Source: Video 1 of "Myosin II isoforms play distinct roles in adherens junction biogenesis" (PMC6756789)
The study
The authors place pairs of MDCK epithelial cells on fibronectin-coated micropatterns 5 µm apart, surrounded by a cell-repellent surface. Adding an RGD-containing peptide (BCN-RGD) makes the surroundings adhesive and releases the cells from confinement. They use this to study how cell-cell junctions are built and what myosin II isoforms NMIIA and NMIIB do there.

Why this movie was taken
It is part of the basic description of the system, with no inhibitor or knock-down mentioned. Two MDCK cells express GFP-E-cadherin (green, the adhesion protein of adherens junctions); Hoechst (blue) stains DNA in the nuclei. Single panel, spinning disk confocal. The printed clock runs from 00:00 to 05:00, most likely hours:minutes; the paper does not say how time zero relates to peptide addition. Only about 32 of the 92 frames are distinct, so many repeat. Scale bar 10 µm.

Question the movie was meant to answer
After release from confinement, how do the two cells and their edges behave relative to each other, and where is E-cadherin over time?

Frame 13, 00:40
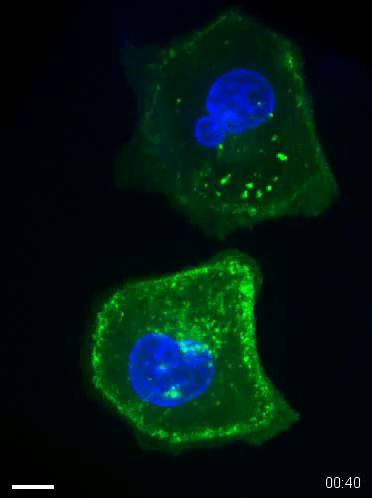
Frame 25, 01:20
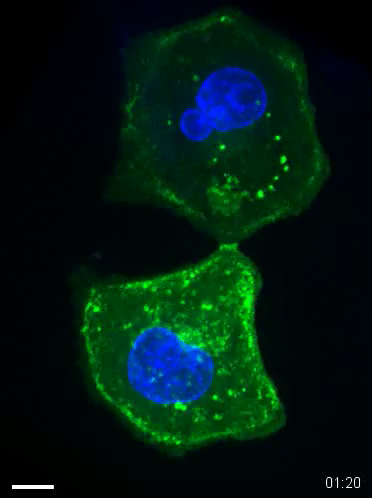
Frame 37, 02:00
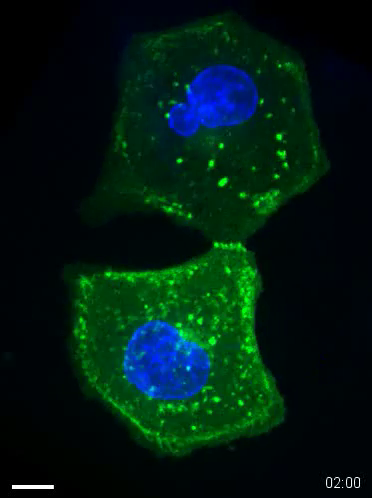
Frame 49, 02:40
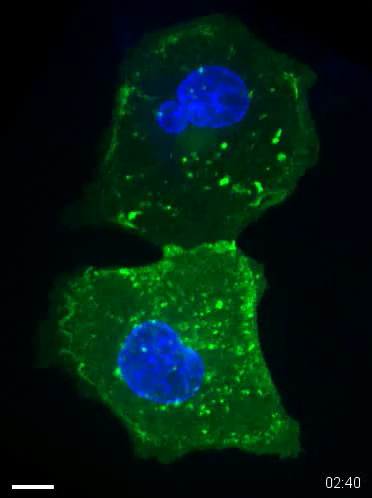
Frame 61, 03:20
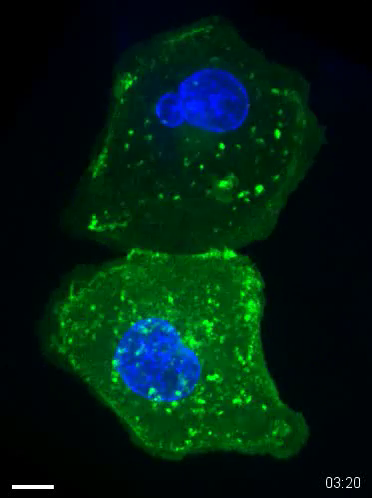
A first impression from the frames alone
Recurring diffuse E-cadherin patches that give way to compact bright bodies. Seen: one cell repeatedly shows a diffuse, ruffled-looking E-cadherin patch several micrometres wide in roughly the same front region. A small, faint one appears at 00:20. A large one grows at 01:10 and is most diffuse at 01:20, with a compact body there by 01:40. Others appear near 02:00 on the free-edge side, at 03:20, and at 03:40, with a compact body in its place at 03:50. Known: macropinocytosis and circular dorsal ruffles can internalise unpaired cadherin. Inference: these may be repeated dorsal-ruffle or macropinocytic events that clear cadherin from the front membrane of a spreading cell, independent of the junction. The notes call each patch transient but do not treat them as one repeating process. The lower cell shows no obvious equivalent, although its bright background could hide one.

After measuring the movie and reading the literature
Diffuse E-cadherin patches flare beside existing bright spots
In one kidney cell of one movie, a diffuse patch of the adhesion protein E-cadherin about 6-8 micrometres across appears and fades twice, two hours apart and 2-3 micrometres from the same place, each time where a bright spot was already present, so the patch is not shown to be what makes the spot.

What cannot be decided comes first. To call these patches dorsal ruffles that swallow E-cadherin one needs depth, actin, a fluid tracer, faster frames and a second cell. The movie has none. The single test it allows, whether patch or compact body comes first, went against the proposed sequence.

The patches are real. In the upper cell a diffuse E-cadherin patch lies between nucleus and contact at 1:10-1:30, largest at 54 µm², and another at 3:20-3:40, largest at 44 µm². They are 11-18 µm inside the cell edge, and brighter over background than the steady perinuclear patch. Signal in the object rises about threefold or more, then falls. That makes two episodes in one of two cells; the second dips at 3:30 and may be two events.

The list of four or more shrinks. The 0:20 patch is small and faint. The 2:00 object is clumpy, near the free edge, and part of a band that persists to about 3:00.

The order is the main correction. In episode 1 the compact peak dips at 1:20 and a brighter body follows at 1:40, as the reader said. But a compact body already stood there at 0:30-1:00, and before episode 2 one had stayed within about a micrometre from 2:00 to 3:10 and remained bright inside the patch. Body first in two of two; patch giving way to a new body in one of two at most.

Several measurements limit my own reading. The filter's peak height does not tell patch from body; only area and position do. One neighbouring punctum dims by about a third during episode 1, so a local focus change is possible, although two others stay steady. Late time points were judged by eye because the printed tables were cut.

A ruffle-like membrane fold beside a long-lived endosome is slightly favoured (45%) over an endosome that loosens and re-condenses (35%).

Neither other movie is a fair test, and absence in the bright lower cell is not shown. Figure 1b uses this pair but skips both episodes, and the text mentions neither ruffles nor endocytosis.

Recurrent, point-originating dorsal ruffles are known in fibroblasts (opened), and titles show that cadherin macropinocytosis has been published (not opened). What is left is a body that precedes the patch, seen twice in one cell: a lead, not a result.

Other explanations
1. Endosome or carrier cluster that loosens and re-condenses, about 35%. For: body present before both episodes; in episode 1 its peak dips to 142 when the patch is largest and a brighter body (250) follows; clumpy at 1:10, 1:30, 3:30. Against: no separate vesicles resolved at 1:20 and 3:40, though compression could hide them.
2. Membrane or vesicles passing through focus or slice, about 15%. For: 0.5-3 µm z-steps, projection not stated; neighbour C dims during episode 1. Against: D and E stay bright and in place.
3. Compression smearing of puncta, about 5%. For: block edges visible. Against: integrated signal rises about 3-fold or more, and the shape differs between successive time points.

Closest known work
Nearest opened: PMC4289068 (passages), circular dorsal ruffles in fibroblasts: they start from points, are about 5 µm wide, recur and avoid the nucleus. Same: size, recurrence, local origin. Differs: actin in fibroblasts, no cadherin.
PMC8091128 (passages): E-cadherin internalised in small vesicles in Rac1-activated keratinocytes, with macropinocytosis excluded by BSA; counts against assuming the large-ruffle route.
PMC11507850 (word search only): ruffle review; the one passage returned does not concern cadherin in ruffles.
Not opened: Bryant et al. 2007 'EGF induces macropinocytosis and SNX1-modulated recycling of E-cadherin' and Sabatini et al. 2011 'Cadherins at cell-autonomous membrane contacts control macropinocytosis' (titles in the a check reference list; probably the closest in substance); PMC4326200 (abstract).
Left as new: only the bright body standing at the site before the patch, in 2 events in one cell.

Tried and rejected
Radius-4 opening kept puncta. Radius-6 opening found patches and also margins. The percentile filter found patches but also compact bodies by peak height and edge bands by area, and is swamped in the lower cell. A synthetic injection into the lower cell was run but its output was cut off, so it is not used and was not repeated. One script failed. Rejected: four equivalent repeats; patch-to-body as a general sequence; whole-frame bleaching or saturation as the cause. Literature searches found no direct match in MDCK.

